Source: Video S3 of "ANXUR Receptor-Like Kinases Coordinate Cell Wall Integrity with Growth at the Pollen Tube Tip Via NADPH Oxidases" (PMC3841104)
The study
The authors change the dose of the ANXUR receptor kinases (ANX1, ANX2) in Arabidopsis pollen tubes, which grow at their tip, and test what this does to growth, secretion and the cell wall.

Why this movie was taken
It shows example photobleaching (FRAP) experiments, used to assess exocytosis at the tube tip. Green is ANX1-YFP, the receptor fused to a yellow fluorescent protein, a plasma membrane protein. There are four panels, each with one tube grown in vitro, tip to the right. Top two: ANX1-YFP in the anx1 anx2 double mutant (complemented lines). Bottom two: ANX1-YFP in wild type (over-expressing). The apical region was bleached with a full-power 514 nm laser on a confocal microscope, at t = 0 on the printed clock. Frames are 4 s apart, from -20 s to 116 s. Scale bar 5 µm. Green arrows, where they appear, are the authors' annotations.

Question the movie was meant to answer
After bleaching, how do the YFP signal at the tip and the position of the tip change over time, and do the two genotypes differ?

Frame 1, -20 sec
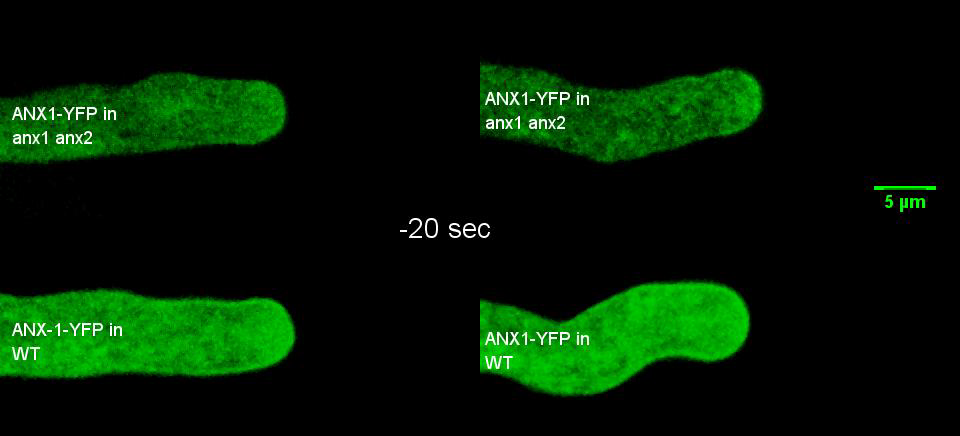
Each pollen tube is a single cell that elongates only at its dome. Work on tip growth in general shows that actin-based transport carries secretory vesicles to the apex, where they fuse and add membrane and pectin-rich wall, while turgor stretches the soft new wall and endocytosis retrieves surplus membrane. Secretion must keep pace with expansion: tubes lacking both ANXUR kinases are known to burst, so these receptors probably help keep the two in balance.

ANX1-YFP is itself secretory cargo, so it marks both the plasma membrane and the compartments carrying it. Before bleaching, all four tubes are intact, with smooth, rounded tips. In the complemented anx1 anx2 tubes, the receptor forms a thin rim at the dome and a grainy internal pattern, somewhat enriched toward the apex, probably vesicles and other endomembranes. The wild-type tubes carrying extra ANX1-YFP are brighter throughout, consistent with higher expression if imaging settings match, and their strong internal signal partly masks the rim.

Bleaching will destroy apical YFP permanently, so any early return must come from unbleached receptor arriving by vesicle movement and fusion, or by lateral diffusion in the membrane. One frame cannot show whether these tubes are growing; tip position over time will.

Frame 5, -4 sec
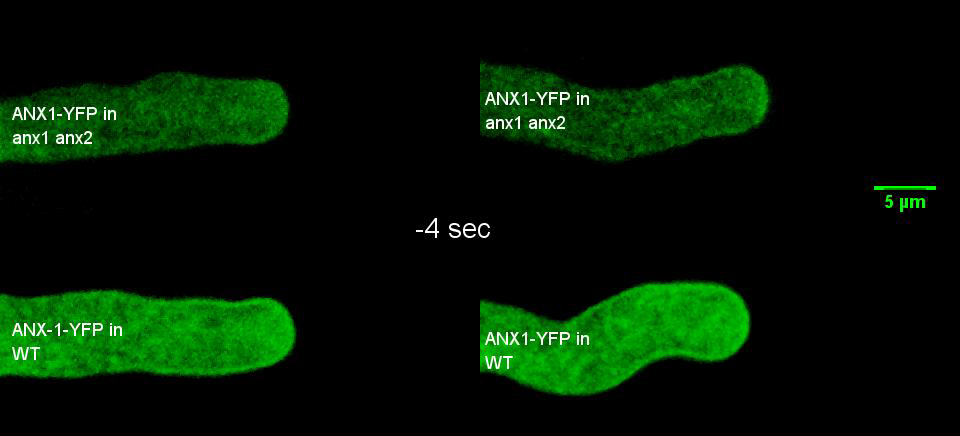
The two complemented anx1 anx2 tubes are elongating, while the two wild-type tubes carrying extra ANX1-YFP are not measurably advancing. One complemented tube extends its dome steadily by about half a micrometre in 16 s, roughly 2 µm/min, while its bent shank stays in place, so this is tip growth rather than drift. The other advances only about 0.2 µm. Their apical rim persists as the surface expands, so new receptor-bearing membrane is probably being delivered there.

The stalled over-expressing tubes still have intact domes and a shifting internal texture, suggesting that their cytoplasm remains mobile. Extra receptor might restrain expansion, but these tubes could also be pausing or have stopped earlier, and stalled growth does not by itself mean stalled secretion.

Internal YFP fades, most clearly in the complemented tubes, and the rim now stands out better in the wild-type ones. Repeated scanning probably bleaches some fluorophore, so later recovery must be judged against this loss.

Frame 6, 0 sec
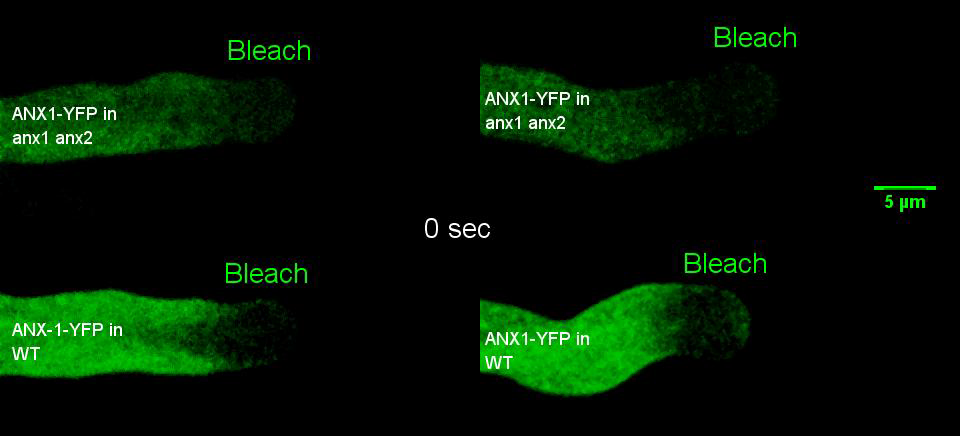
The bleach has destroyed most apical ANX1-YFP fluorescence in all four tubes, but the cells survive it, with intact domes and labelled shanks. The receptors are presumably still there, only dark, so the dome can now report the arrival of unbleached ANX1-YFP.

The cytoplasm is already mixing. In one over-expressing tube, a dark wedge runs back along the centre while bright cytoplasm reaches further forward along the flanks. This fits reverse-fountain streaming, known in pollen tubes, with forward flow at the cortex and return through the core. The second over-expressing tube has a more even boundary and keeps a patchy signal at its dome, either incompletely bleached or newly delivered receptor. One complemented tube is dark furthest back: cytoplasm 6 to 10 µm behind its tip has lost about two thirds of its signal, so it has less bright receptor nearby to refill from.

Both complemented tips have advanced roughly 0.6 to 0.7 µm, too far for 4 s at their earlier pace, so the bleach probably took longer than the clock implies. The over-expressing tips have barely moved. The distal shanks brighten, which could reflect streaming or altered detection, so this is not evidence of new synthesis.

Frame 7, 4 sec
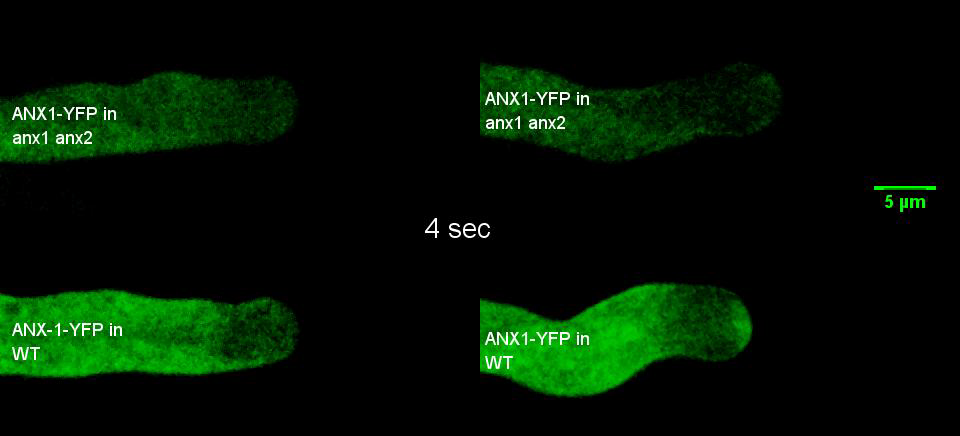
Unbleached ANX1-YFP is already returning to the dome in all four tubes. In the over-expressing tubes, the dark central wedge has largely filled in. In one of them, labelled cytoplasm now reaches along a flank toward a dome that has regained a faint outline. The other has a bright cap at its extreme apex, ahead of a darker subapical zone.

That cap is hard to explain by receptor diffusing along the membrane from the shank, which should refill the nearest membrane first. Vesicles carried forward and gathering or fusing at the apex are more likely, although this dome kept some signal after the bleach, and YFP can partly recover spontaneously from a dark state. Signal inside the dome shows delivery, not necessarily exocytosis.

The complemented tubes regain a weaker apical outline, but their lower starting signal prevents a comparison of rates by eye. The tips moved too little to judge growth, partly because their edges are now easier to see. Apical supply evidently continues even in the barely advancing over-expressing tubes.

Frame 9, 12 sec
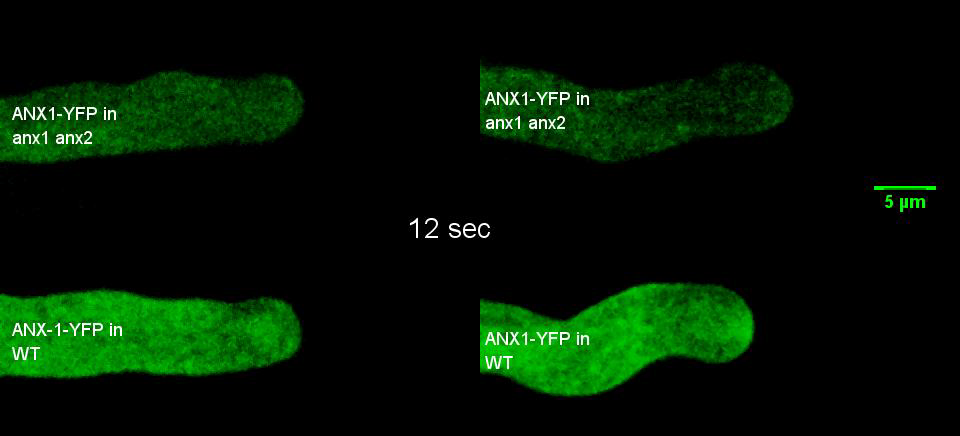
Labelled cytoplasm is rapidly refilling the bleached tip of both over-expressing tubes, whose domes are back to about 65 to 75% of their pre-bleach signal. In one, ANX1-YFP spreads through the dome over two frames and concentrates in a patch behind the apical membrane, while a dark remnant persists along one subapical flank. In the other, the apical cap persists as the darker zone behind it fills. This speed and unevenness argue against membrane diffusion, or dye recovering in place, as the main source. Vesicles streaming forward into an apical pool are more likely, but signal inside the dome is not yet receptor inserted by fusion.

The complemented domes are back to about 40 to 50%. One nears its shank's brightness and regains a rim, so relative to its own shank it refills about as well as the over-expressing domes; the other, which lost more label behind the tip, stays dim with a faint rim and scattered grains.

That dimmer tube nevertheless extends about 1 µm in 8 s and its neighbour about 0.6 µm, against 0.3 and 0.15 µm in the over-expressing pair. All four domes now move faster than before the bleach, and the over-expressing ones had not been advancing at all. Why is unclear; the intense light, a coincidental change of pace, or both could contribute. Refilling of the dome still does not rank with elongation, perhaps because expansion dilutes arriving receptor or much of the refilling is intracellular.

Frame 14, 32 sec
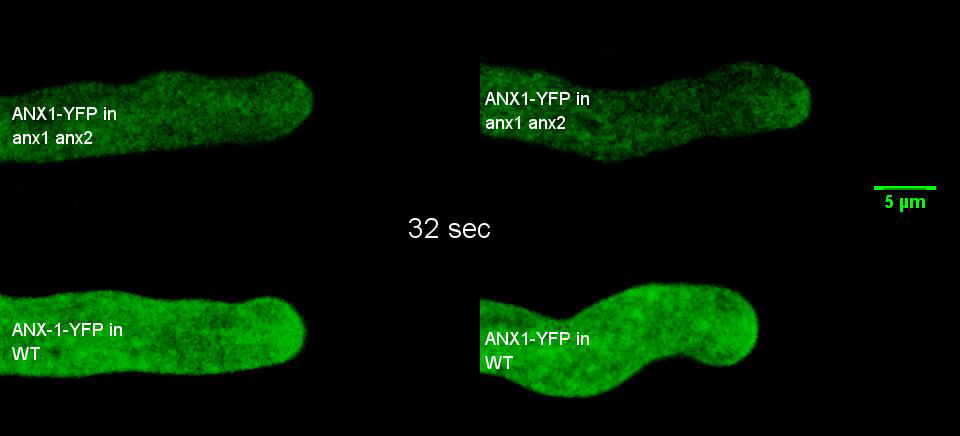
Exocytosis has probably put ANX1-YFP back into the apical membrane of the over-expressing tubes, and vesicles have rebuilt the pool beneath it. At 16 s, where the authors' arrows point to both over-expressing tips, one dome has a thin apical rim about 30% brighter than the cytoplasm just behind it; that cytoplasm catches up only over the next 4 to 8 s. Signal at the membrane before the pool is full fits insertion by fusion, and its arrival first at the tip centre matches bleaching of another receptor kinase, AtPRK1, in tobacco tubes (PMC5293803). The other tip keeps a bright apical rim through 32 s while the cytoplasm behind it evens out. In the first tube the dark, bleached zone has broken up and shifted back toward the shank, as rearward flow would produce.

The over-expressing domes are now at over 90% of their pre-bleach signal, the complemented ones at about 75%. The faster complemented tube gathers ANX1-YFP along its advancing apex while the subapex stays dim, so supply there favours the growing surface.

The complemented tubes add about 0.8 and 1.5 µm in 20 s, the first slowing until about 24 s and then accelerating. The over-expressing tips gain only about 0.3 µm each; one makes most of that by 20 s and then stops, while the other creeps on. Abundant apical receptor supply is therefore not enough for fast growth, and wall yielding may limit it.

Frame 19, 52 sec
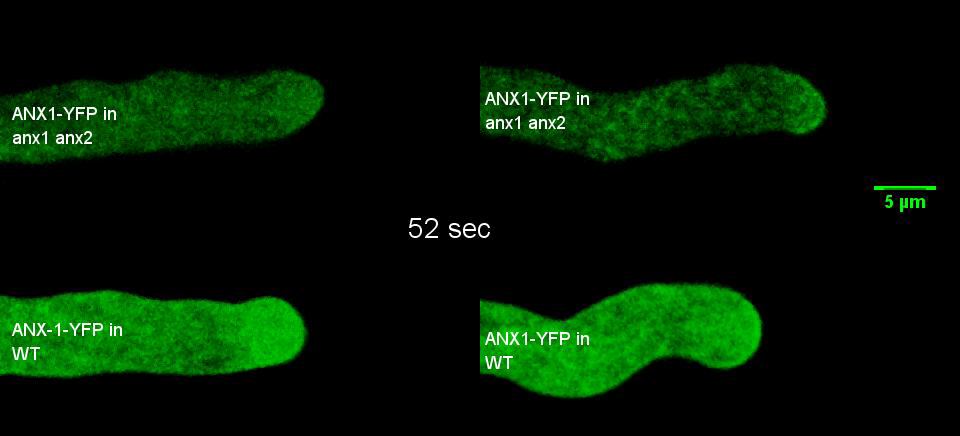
Exocytosis probably now restores ANX1-YFP to the growing membrane of the faster complemented tube. Between 32 and 44 s its apical signal sharpens into a thin crescent covering the advancing face, and between about 40 and 48 s that whole face shifts some 0.4 µm toward one flank, where the dome starts to bulge. The crescent moves with the growing face and neither side of it is clearly brighter, so membrane delivery and expansion coincide, but the movie does not show secretion leading the turn. The tube gains about 1.2 µm in 20 s.

The other complemented tube grows fast until 40 s, at about 4 to 5 µm/min, then slows to about 1 µm/min by 48 to 52 s, adding 0.9 µm in all as its dome narrows and bends. Its apical rim is only faint. The authors' arrows at these two tips, at 40 and 44 s, probably mark returning membrane signal, some 25 s later than the arrows on the over-expressing tubes.

One over-expressing tube packs its dome with nearly uniform ANX1-YFP, sharply bounded from the dimmer shank. This fits a dense pool of vesicles, with supply exceeding what expansion uses. The other has a distinct apical rim amid well-mixed cytoplasm, better evidence for membrane reinsertion. Yet they advance less than 0.1 and about 0.3 µm, so the growth contrast persists despite strong recovery.

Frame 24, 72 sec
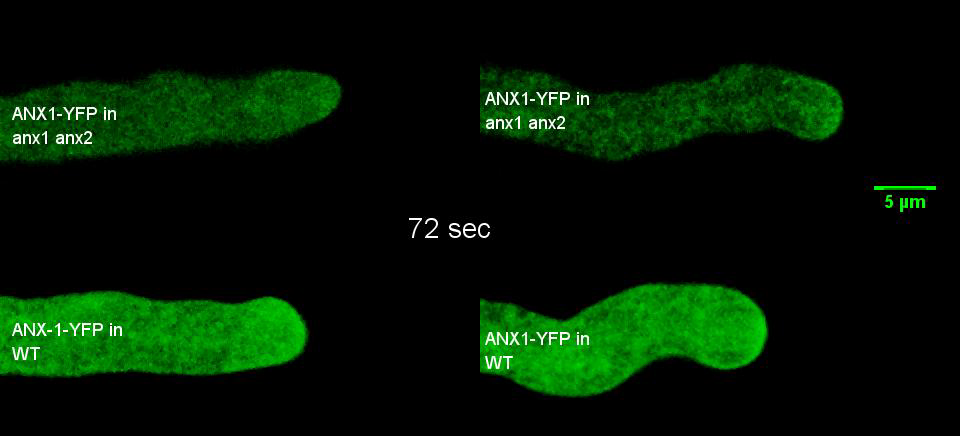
Both complemented anx1 anx2 tubes keep building new tip, each adding about 1.4 µm in 20 s. The one that had slowed enters a second burst, reaching about 6 µm/min between 56 and 64 s before easing by 72 s as its dome tapers. Fast growth up to 40 s, a lull near 50 s and this burst suggest pulsed growth. The other keeps swelling toward the flank to which its growing face had shifted, its advance rising and falling more mildly. Its crescent loosens into a grainy apical fill with a thin rim, as expected if vesicles keep arriving while inserted receptor spreads or is retrieved.

In one over-expressing tube, the packed apical pool first reaches further back, to about 6 µm at 60 s, then loses its sharp rear boundary and grades into the shank, with signal remaining strongest near the apical membrane. Vesicles are probably being carried rearward and mixed, so the pool is not a static plug. This tube gains only about 0.1 µm. Its neighbour keeps a rim and creeps forward steadily by about 0.5 µm, reinforcing the view that over-expressing growth is slowed rather than abolished.

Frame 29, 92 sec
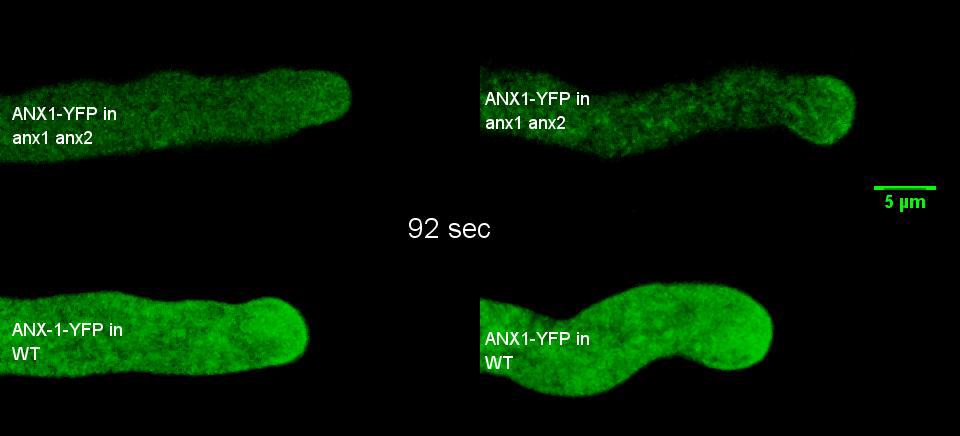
Apical supply and elongation continue in both complemented anx1 anx2 tubes, but both have slowed, adding about 0.8 and 1.0 µm in 20 s against 1.4 µm before. The tapered tube falls to about 1.5 µm/min until 84 s and then climbs to about 4 µm/min, its next slow-to-fast change after those near 28 and 56 s, so its growth is pulsing about every half minute. Pollen tubes are known to oscillate, though the period varies with species and growth state (PMC5853864). The bulging tube varies little, rising only from about 2.5 to 3.5 µm/min. Its apical rim and dome are brightest around 76 to 84 s, and its dome now widens on both sides, from about 5.3 to 5.9 µm, probably because wall yielding and secretion cover a broader surface. The neck behind it looks narrower partly because its label fades.

In the over-expressing tubes, vesicles probably repack the apex. One dome regains a sharply bounded pool by about 80 s, with a vaguer edge again by 92 s, while advancing only about 0.1 µm, so its pool forms, disperses and re-forms almost without growth. The other tube concentrates signal toward its front and gains about 0.5 µm, a little over half the pace of the slower complemented tube, so individual tubes vary considerably within a line.

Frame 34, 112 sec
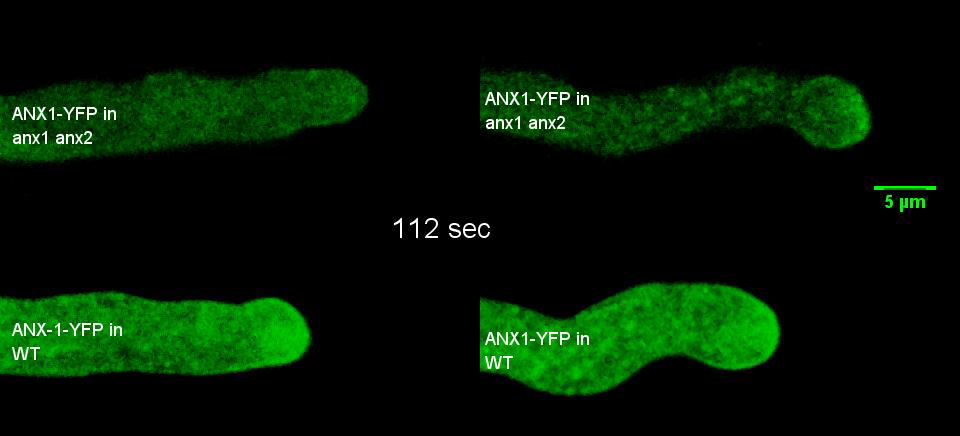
The complemented anx1 anx2 tubes regain speed, adding about 1.4 and 1.2 µm in 20 s, but by different routes. The tapered tube extends at about 3 to 5 µm/min throughout, with only a faint apical ANX1-YFP rim. The bulbous one slows to about 2 µm/min, surges to about 6.5 µm/min between 100 and 108 s with its foremost point swinging toward one flank, then almost stops. Its rim brightens over that advanced part by 108 s and stays bright at 112 s as growth halts, so receptor accumulates there late in the surge rather than before it. Membrane delivery and expansion fall at the same site, but 4 s sampling and a single clear surge cannot show which drives the other.

The over-expressing tubes add about 0.15 and 0.5 µm. Both keep a bright apical zone ahead of mottled cytoplasm, probably vesicles gathering where larger organelles are excluded. The growth gap has reopened, reflecting the slow phase of the complemented tubes at 92 s rather than a change in the over-expressing ones. In these four tubes, receptor resupply still does not predict elongation.

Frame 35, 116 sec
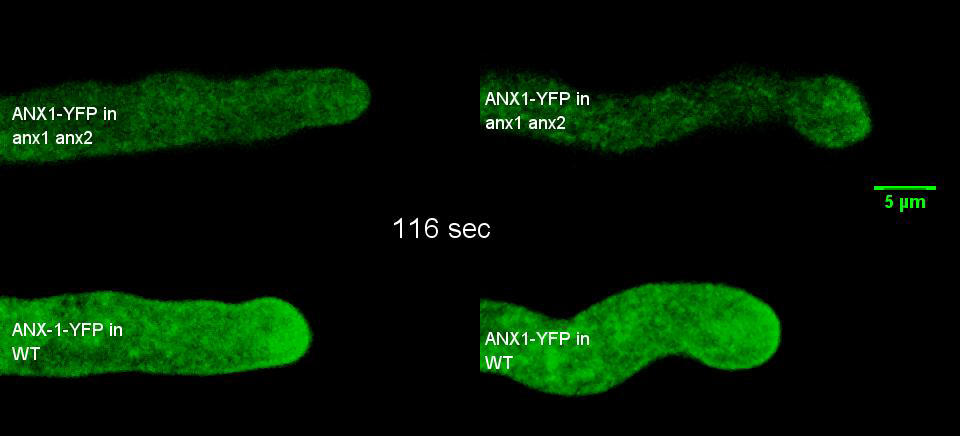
The tubes end as they have behaved throughout, with the two complemented anx1 anx2 tubes out of step. The tapered one adds about 0.2 µm in 4 s, while the bulbous one barely advances and its apical ANX1-YFP rim fades, consistent with a lull after its surge, though one dim frame cannot show that exocytosis fell. The over-expressing tips move 0.1 µm at most, close to measurement error. Their cytoplasm still circulates: the shank mottling rearranges within 4 s while the apical zone stays bright, so that zone is probably maintained by continuing vesicle turnover.

Since the bleach, the complemented tubes have added roughly 6 to 8 µm and the over-expressing ones about 1 to 2.5 µm, yet all four domes recovered ANX1-YFP. Extra receptor may therefore uncouple secretion from expansion, perhaps by stiffening the wall or stimulating secretion. Two tubes per line, and a vesicle pool that obscures the membrane, cannot settle whether exocytosis rates differ.

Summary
Pollen tubes elongate at the dome, where secretory vesicles deliver membrane and wall material, turgor stretches the wall and endocytosis retrieves excess membrane. ANX1-YFP travels this route. Bleaching at 0 s darkened all four apices, yet unbleached receptor was returning by 4 s. The over-expressing domes regained about 70% of their pre-bleach signal by 12 s and over 90% by 32 s. This was fast and uneven, sometimes strongest at the extreme apex, so forward transport in streaming cytoplasm explains it better than diffusion along the membrane. In one tube a thin apical rim appeared at 16 s before the cytoplasm beneath it had filled, which fits insertion by exocytosis.

The complemented anx1 anx2 tubes regained about 40–50% by 12 s and 75% by 32 s while growing about 6 and 7 µm between 4 and 116 s, roughly 3–4 µm/min. One tapered and grew in pulses; the other turned toward one flank and swelled. The over-expressing wild-type tubes added only about 1.1 and 2.3 µm, yet kept a bright apical pool, probably vesicles. Receptor supply and elongation were therefore poorly matched across these tubes. That agrees with later work, which describes ANX over-expression as inhibiting growth through overactive exocytosis and wall build-up at the tip (PMC11591785).

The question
The movie answers this largely for growth and partly for exocytosis. ANX1-YFP returns to all four tips, sooner in the over-expressing pair; the authors' arrows mark their tips at 16 s and the complemented tips at 40 and 44 s. One complemented dome regains its immediate pre-bleach level by about 52 s, the other levels off near 80–90%. Tip position differs clearly: the complemented tubes advance about 2.5 to 6.5 times further between 4 and 116 s. Whether exocytosis itself is faster remains unproven here. The complemented tubes faded more during imaging, one lost label well behind its tip, and the other refilled as fast as the over-expressing tubes when judged against its own shank. Expression and growth dilution also vary, intracellular label hides the membrane, and there are only two tubes per line.

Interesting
1. The tapered complemented tube grows in repeated pulses, fast near 36, 64 and again after 88 s, with lulls near 20, 50 and 80 s, so about every 30 s. Apical ANX1-YFP does not clearly follow this rhythm. Confidence is good for the pulses, low for an exact period; a published oscillating Arabidopsis tube had a period near 49 s (PMC5853864). Longer recordings of tip position, calcium and membrane signal, without bleaching, would test period and phase.

2. All four tubes move faster just after the bleach than before it, and both over-expressing tubes, motionless for the 16 s before, begin to advance. The change is visible but its cause is not: the light dose or chance could explain it. Mock bleaching of the shank, and longer records before the bleach, would separate these.

3. In one over-expressing tube, a sharply bounded apical pool is present at 52 s, blurs by about 60–70 s and re-forms by 80 s, almost without elongation. Vesicle supply may cycle independently of expansion. I am fairly confident about the pool, less about its identity. RabA4 vesicle and actin markers, with electron microscopy, could test this.

